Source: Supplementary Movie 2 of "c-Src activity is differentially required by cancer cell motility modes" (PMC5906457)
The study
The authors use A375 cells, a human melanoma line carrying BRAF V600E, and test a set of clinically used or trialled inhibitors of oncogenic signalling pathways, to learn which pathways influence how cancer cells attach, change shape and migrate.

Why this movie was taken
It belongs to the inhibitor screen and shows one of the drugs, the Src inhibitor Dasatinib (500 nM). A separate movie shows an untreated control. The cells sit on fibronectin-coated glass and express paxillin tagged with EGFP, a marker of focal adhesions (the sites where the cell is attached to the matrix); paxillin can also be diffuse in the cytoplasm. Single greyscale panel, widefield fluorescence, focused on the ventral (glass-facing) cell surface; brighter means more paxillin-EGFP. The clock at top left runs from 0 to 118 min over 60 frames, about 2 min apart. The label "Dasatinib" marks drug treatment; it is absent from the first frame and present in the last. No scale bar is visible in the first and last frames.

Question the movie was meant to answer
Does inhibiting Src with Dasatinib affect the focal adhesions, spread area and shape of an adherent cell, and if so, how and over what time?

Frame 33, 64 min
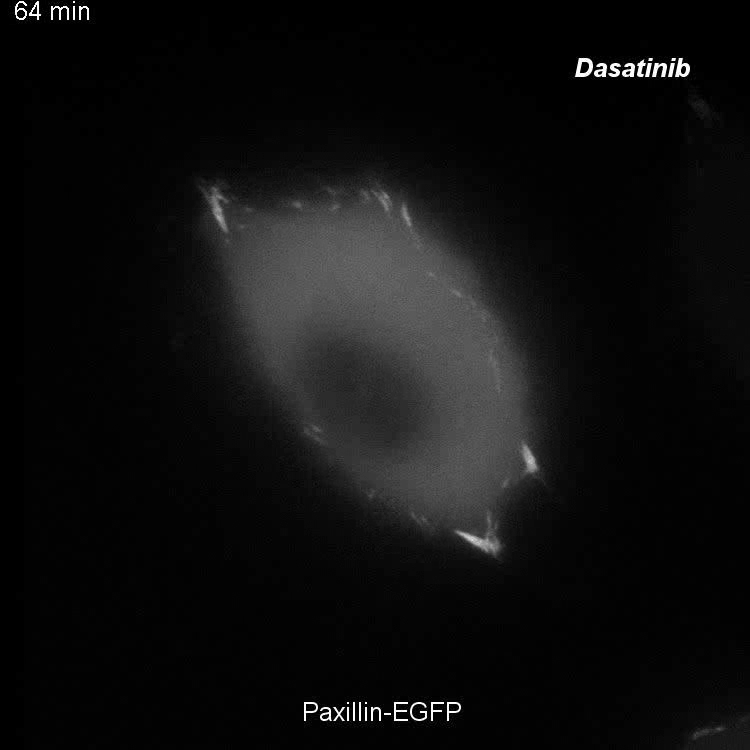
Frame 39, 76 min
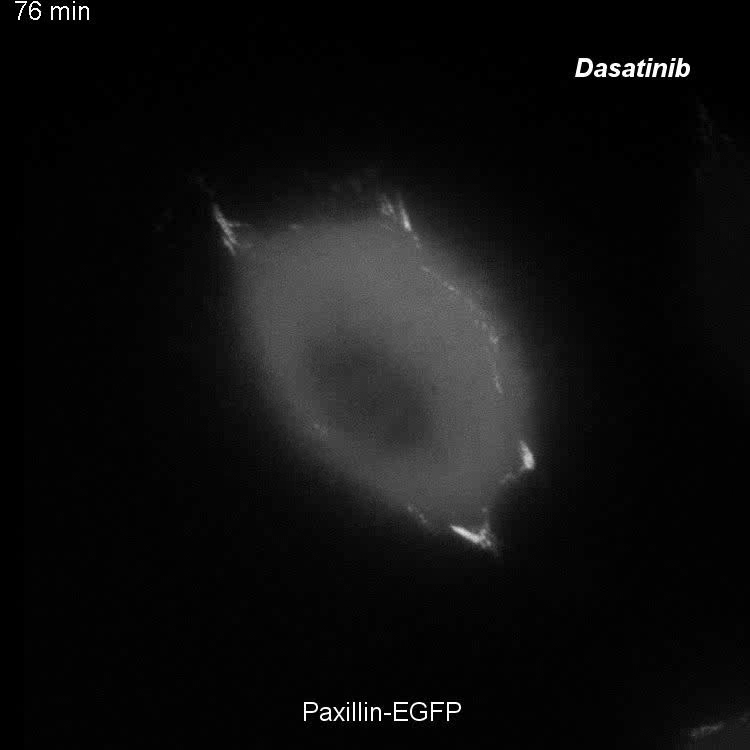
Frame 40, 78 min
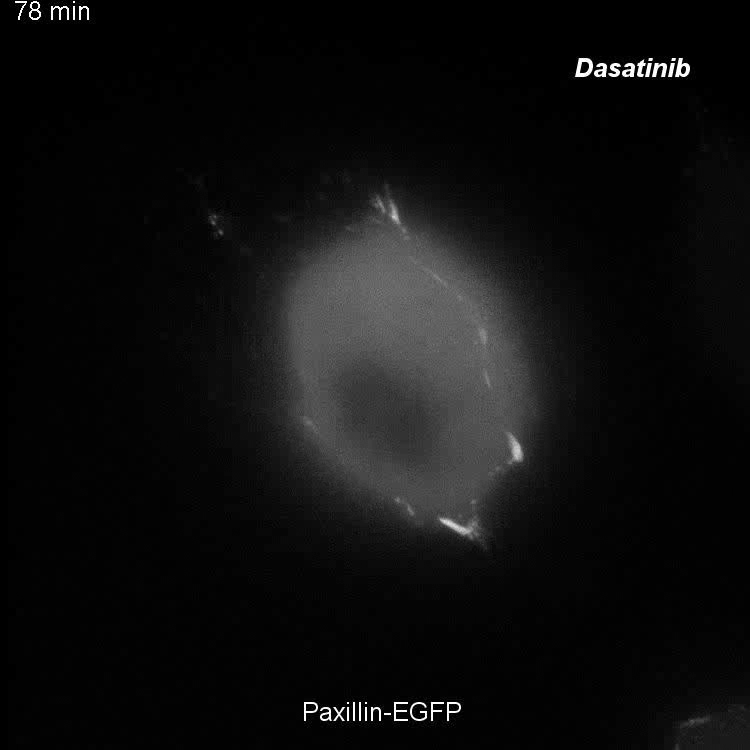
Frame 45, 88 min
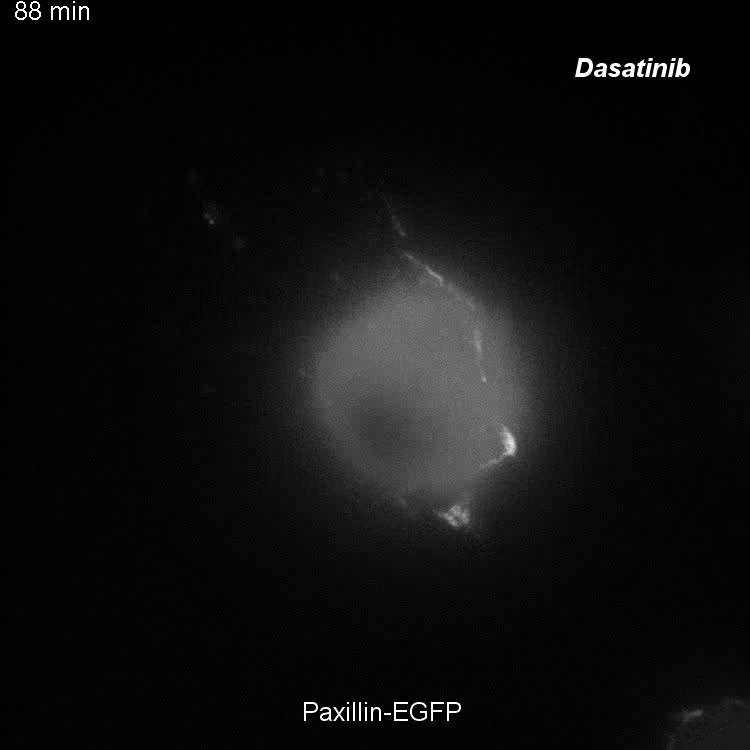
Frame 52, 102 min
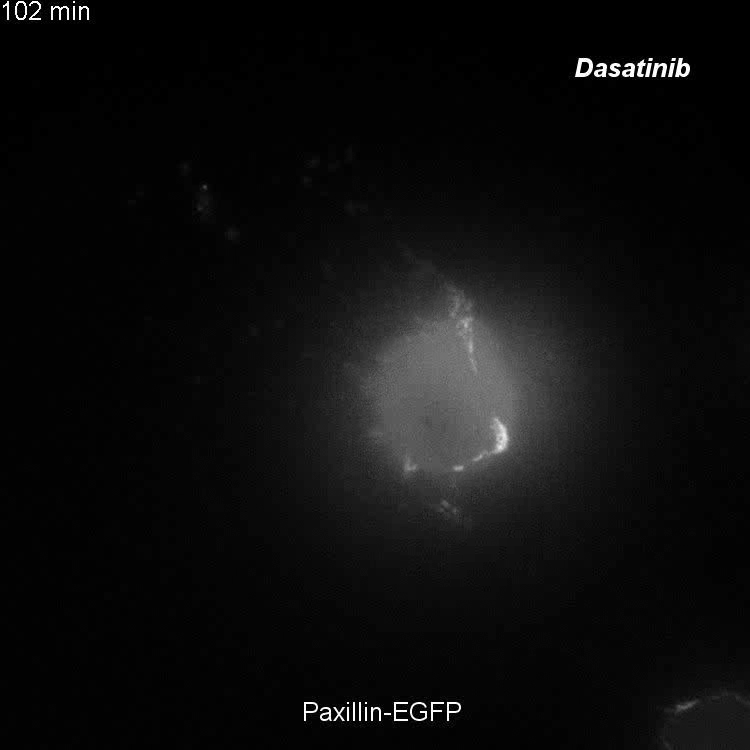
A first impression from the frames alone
Retreating edges repeatedly assemble long paxillin lines parallel to the margin. Seen: before the drug, most adhesions are short separate streaks, many pointing inward or oblique to the edge. During collapse, edge-parallel paxillin appears in three places: a short branch along the broad-end edge (about 68-76 min), a chain along the flank (from about 58 min), and a line along the concave edge beside the surviving narrow-end anchor (from about 76-88 min to the end). Known: Src-FAK signalling promotes adhesion turnover, and concave edges between anchors often carry contractile actin bundles. Inference: the cell may be switching from pointed anchors to edge-lining adhesion assembly under an actin arc, rather than simply losing adhesions. The line beside the narrow end persists after the tip anchor at its other side has faded (by about 104 min), so it does not seem to need that second anchor. This weakens the notes' idea that tension between the two anchors is enough to explain it.

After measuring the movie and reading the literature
Shrinking drugged cell edge gains a paxillin line
In one melanoma cell rounding up under the Src inhibitor Dasatinib, one short inward-curved stretch of the edge gains a bright line of the adhesion protein paxillin, but the other two reported lines are mainly old adhesions that slid inwards and a faint, brief edge streak, so a general switch to edge-lining adhesions is not shown.

First, the limits: this is one cell in one Dasatinib movie. No second treated cell, no undrugged retracting cell and no actin or integrin channel was available, so the cause is untested.

In this cell, paxillin does come to lie along parts of the retreating edge, but the three reported lines are three different things, and only one is clearly new.

That one lies beside the surviving narrow-end anchor. Along a fixed chord its ridge goes from nothing at 54-74 min to 98% of points above threshold at 118 min, while the corner anchor keeps its own signal. Part of the early rise is the edge moving into the measured place; it continues after the line is nearly still. The control's concave bottom edge gives no such ridge in its late frames, though adhesions on its top edge do cross the threshold. None is evident in sampled frames of S3 and S4.

The flank chain is mostly old. Kymographs join it to adhesions present before the drug, and one of them slides about 52 pixels between 6 and 78 min without turning. Faint new fragments also appear there, and the last flank streak brightens late. The broad-end branch is a faint streak lasting about ten minutes, lost when the corner snaps.

A switch from pointed to edge-lining adhesions is therefore not supported for the whole cell. Before the drug 53% of adhesions already lay within 20 degrees of the edge (control 37%), with no lasting rise up to 64 min. Later angles cannot be trusted.

The claim that the line needs no second anchor also weakens. As the old tip fades (94-106 min), a paxillin spot grows at the line's far end, where a tether to the tip met the edge; it is there before the tip is lost, and stays. The line still has two ends, as an arc under tension would. Tension is inferred.

Best reading: a contracting cell with weakening grip gathers sliding adhesions at its border and recruits paxillin along one arc. Edge-parallel and sliding adhesions are ordinary; bundles that acquire adhesions at both ends are known in untreated cells; Dasatinib is known to contract cells. A membrane fold is disfavoured by brightness and a fixed end, not excluded.

The paper prints this cell with the flank chain visible and describes de-adhesion and disassembly only. Its Fig. S2, the nearest repeat, was not provided. What remains is one arc, in one cell, that seems to rebuild adhesion during collapse.

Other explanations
(a) Drug-induced switch to edge-parallel adhesion assembly (first reader): about 10%. For: the concave line is real; faint new fragments on the flank. Against: edge-parallel adhesions already dominate before the drug with no lasting rise, and the flank chain is mainly old adhesions (6, 8, 33).
(b) Membrane fold, overhang or thick cortex in widefield as main cause: about 15%. For: the body overhangs the contact area; no TIRF. Against: the line is up to 75 counts above local background when the whole cytoplasm is about 100, is narrow and beaded, and its end holds position while the rest retreats (3, 7, 33). Not excluded.
(c) Focus or drift artefact: about 5%. Focus drop is at f5-7 (3); left-behind debris moves about 7 px or less from f46 to f60 (33). The corner anchor shifts about 14 px at f39-42, when the far corner lets go (33). Whole-patch registration gave larger shifts but its patch contains the moving cell (26).

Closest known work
Nearest: PMC7877910 (opened, passages): in U2OS and mouse fibroblasts, actomyosin bundles form from the ventral cortex, adhesions then grow at both ends, more than two adhesions may be engaged before two dominate, and old adhesions can be recycled. Same: an edge or cortex bundle acquiring end adhesions. Differs: beneath the nucleus, migrating untreated cells, actin imaged. PMC4714978 (opened): arcs fuse into contractile bundles and align adhesions; no drug collapse. PMC6639384 (opened): pointing and edge-parallel adhesions are both common and adhesions slide in stationary cells too; no Src inhibition. PMC2967544 (opened): Dasatinib contracts thyroid cancer cells, thickens edge actin, removes phospho-paxillin; fixed cells. PMC8007706 (opened): weakly anchored beta3-integrin adhesions slide inwards with actin. PMC5387130 (abstract opening only): Dasatinib activates RhoA-ROCK in endothelium. PMC8610420 (abstract opening only): stress fibres with internal adhesions. Left as new: paxillin line growth and end-anchor replacement on a concave edge during Dasatinib collapse, one event.

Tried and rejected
Whole-cell adhesion angles as a test of a late switch: usable to about f33, then the widefield halo inflates the contour and detections fall below 1 per frame after f51 although lines are plainly visible, so late nulls are not counted (6). Drift registration on a patch containing the moving cell: rejected (26). Broad-end kymograph column: no clear ridge (8). Membrane fold: disfavoured, not excluded. Tests that could not be run: other Dasatinib cells, Fig. S2, an undrugged retracting cell, actin/myosin/integrin, TIRF, ROCK or myosin inhibition. Literature: 7 searches, no direct match.

